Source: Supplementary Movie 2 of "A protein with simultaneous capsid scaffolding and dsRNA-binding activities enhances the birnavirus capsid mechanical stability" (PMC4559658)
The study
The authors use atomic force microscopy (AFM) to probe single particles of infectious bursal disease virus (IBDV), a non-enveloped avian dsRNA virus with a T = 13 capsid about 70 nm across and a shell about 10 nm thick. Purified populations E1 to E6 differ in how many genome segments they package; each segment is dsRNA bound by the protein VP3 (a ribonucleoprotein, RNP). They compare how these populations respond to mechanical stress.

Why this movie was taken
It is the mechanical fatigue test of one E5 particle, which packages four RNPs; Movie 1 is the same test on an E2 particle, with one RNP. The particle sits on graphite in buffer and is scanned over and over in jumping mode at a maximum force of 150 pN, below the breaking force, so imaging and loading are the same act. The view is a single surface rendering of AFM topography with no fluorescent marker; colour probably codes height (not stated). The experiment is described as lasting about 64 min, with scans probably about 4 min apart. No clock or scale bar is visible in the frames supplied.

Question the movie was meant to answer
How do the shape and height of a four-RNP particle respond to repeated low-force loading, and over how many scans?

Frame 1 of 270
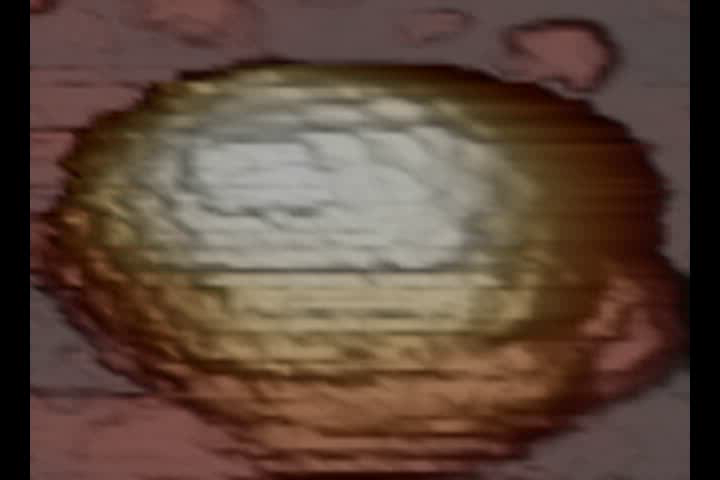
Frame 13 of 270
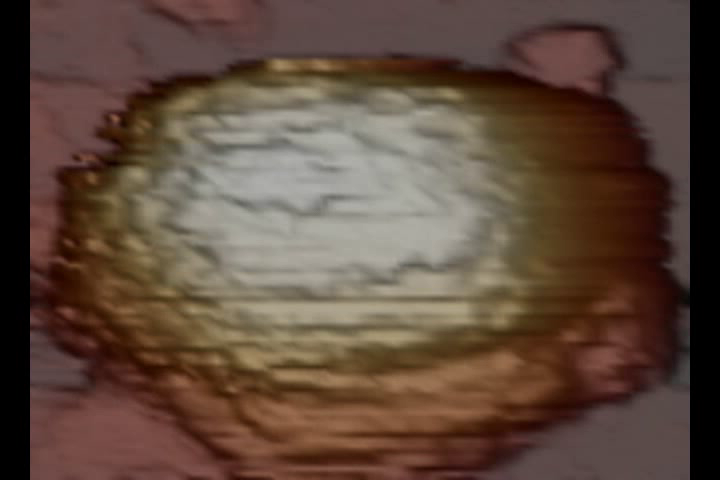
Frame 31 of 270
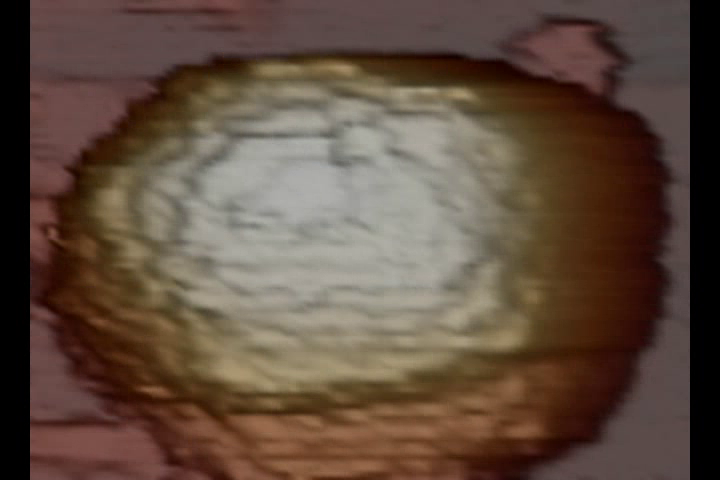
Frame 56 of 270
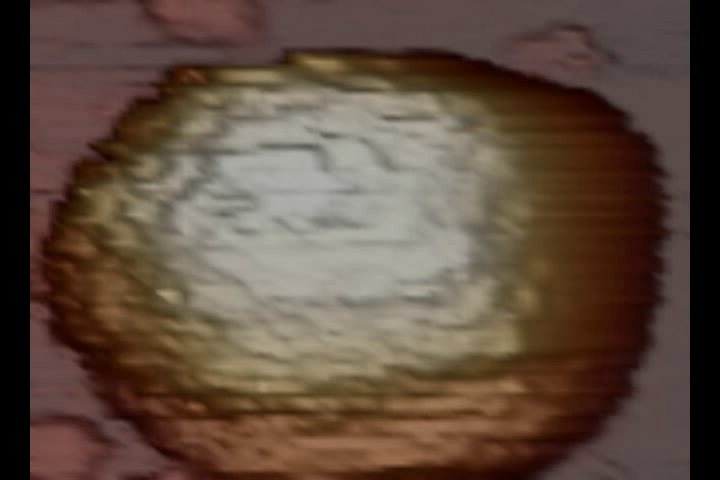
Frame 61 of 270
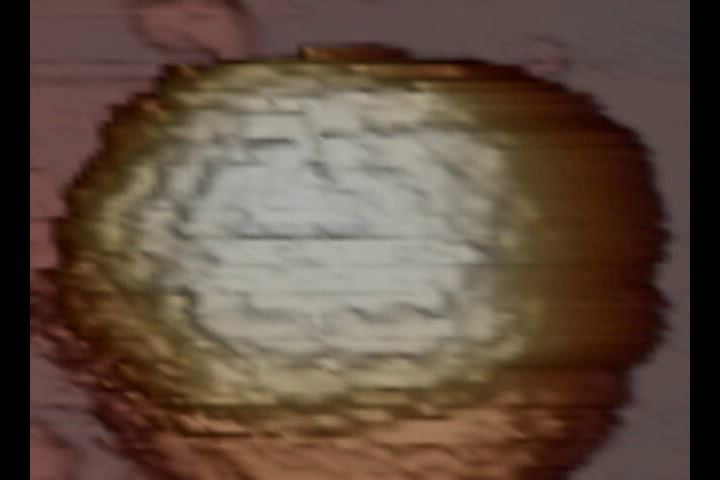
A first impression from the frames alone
The mid-scan drop crosses the crown progressively nearer the far side, as if the particle yields earlier in each loading pass. Seen: several scans have a ledge across the crown, and the near side is always the lower side. The ledge lies well toward the near flank in the first three scans, near mid-crown at frames 61-97, farther back at 106-133, and close to the far rim at 136-146. The far outline moves little. Scans at 31-56 lack a comparable near-side drop, so the trend is not perfectly regular. The unfilled near strip at 197-205 suggests, without proving, that scans run from far to near and that this one stopped early. Inference: if so, the shell may sag partway through each pass and partly recover before the next, needing fewer contacts each time. This would be fatigue developing within a scan before permanent loss. The notes treated most of these ledges one at a time as probable tip jumps, but random jumps should have no preferred sign or steady migration.

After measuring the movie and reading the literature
Virus shell loss spreads from the near side
As an AFM tip scanned one virus again and again, the high part of its shell first appeared to widen toward the viewer and then, from about the seventh scan, was lost from the near side backward; most of the lost height did not return, which fits ordinary lasting damage better than a shell that sags and recovers within each scan.

What cannot be tested comes first: the movie has no raw height, force, line times or scan direction, so whether anything gives way during a pass, and whether it rebounds before the next, cannot be measured. I used the blue/red ratio of the rendering as an approximate height on the crown; it is not rescaled per scan.

The movie holds 19 scans of one four-RNP particle. Half of the reported trend is there. The near edge of the high crown moves toward the viewer in 5 of 5 steps through scans 1-6 (rows 262 to 313), against the claim, then retreats in 5 of 5 steps through scans 6-11 (313 to 155), while the far edge stays at 114-133. Registration is 3 px or less, so drift does not make the retreat. The ledges are mixed: scans 1-3 and 10-11 are disturbed outside the crown on the same rows, scans 6-8 have no full-width ledge, and scan 9 has one strong straight step, with the right flank steady but the left margin also stepping.

The simplest reading is mostly lasting loss spreading from the near side. By scan 11, 111 of 132 crown cells had fallen below scan 6; none was back by scan 11 and one by scan 12. Over scans 6-11, 149 cell comparisons fell and 5 rose of 660; before that, 0 fell and 14 rose. In scan 8 the low patch has a curved edge and leaves a high remnant, unlike a whole crown sagging at one line.

Evidence against strict permanence: between scans 11 and 12, 29 cells rose and 18 fell. Fourteen of 109 lost cells regained at least half their loss, none 90%, mainly on the left and near-left; afterwards the median regain was about zero or below. Debris, tilt, recoil or tip effects could do this; the cause is untested. Sag and rebound is thus unsupported but not strictly excluded for scans 9-11, because an ever-earlier yield would also keep those rows low.

Movie 1 has early thin ledges but no ordered retreat: 0 of 1. The claim covers this one particle.

The paper already reports capsomer loss in frames 6-10 and later peeling; Fig. 3c shows the same patch and hole, Fig. 3f the height steps, and Supplementary Fig. 4 straight-edged near-side losses in other particles. A spreading disassembly front under fatigue was published for adenovirus (PMC3595926). What is left is only the measured edge position: an ordinary result.

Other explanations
(1) Within-pass sag with recovery, yielding earlier each pass (the reader's idea), about 6%. Decisive test (raw force, scan direction, reversed scan) cannot be run. For: straight edge in scan 9; 5 of 5 ordered steps in scans 6-11; partial regain in scan 12 (14 of 109 cells by half or more). Against: 5 of 5 steps the other way in scans 1-6; curved boundary with remnant in scan 8; 0 of 111 lost cells back to scan 6 height by scan 11. The persistence alone does not exclude it, because rows behind an ever-earlier yield line would look low anyway; the curved edges are the stronger argument.

(2) Tip jumps or line offsets alone, about 8%. For: scans 1-3 and 10-11 have disturbances outside the crown on the same rows; scan 9 left margin steps -0.114; Movie 1 has thin ledges. Against: scan 9 right flank is unmoved within its null, and the loss persists and deepens.

(3) Drift, creep or changing tip: the likely cause of the scans 1-6 widening (14 cells rise, 0 fall; inference, untested); about 4% for the scans 6-11 retreat, given registration of 3 px or less.

(4) Sub-case of the best explanation: local break at one line in scan 9, slow scan far to near. About even odds. Scan 7 steps down in the left near area, and scan 8 shows that area low. Direction is unproven: blank strips fall only on the near edge (5 of 40 scans, both movies), but three in a row also fits image-shift cropping.

The remaining ~7% is unassigned, including tilt or rolling of the particle.

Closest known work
PMC4559658 (source; opened): same particle, same loss, described as capsomer dissociation then collective peeling. Left over: only the edge position per scan and the cell counts.
PMC3595926 (opened, passages), nearest other result: adenovirus under mechanical fatigue, where a fracture grows into an irregular disassembly front crossing the capsid over scans. Same: spreading loss under low-force imaging. Differs: virus, and seeding at penton vacancies. No conceptual novelty remains.
PMC13031453 (opened, passages): review; fatigue rifts in TMV grow until the capsid is gone.
PMC13330545 (opened, passages): review; cyclic sub-yield loading frequently gives irreversible damage; says RNPs modulate IBDV fatigue resistance.
PMC10081844 (not opened; seen): adenovirus protein V and fatigue.
Searches for within-scan sag or recovery gave no match; this covers titles and abstracts only.

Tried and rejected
Whole-line offset as sole cause of scan 9: disfavoured by the right flank, though the left margin also steps. Drift as cause of the retreat: disfavoured by registration. Per-scan colour rescaling: disfavoured by the falling crown maximum. One migrating ledge over frames 1-146: rejected. Strictly one-way loss: rejected, because 29 cells rise at 11->12. Blank strips as proof of scan direction: ambiguous. Graphite colour as height control: weak.

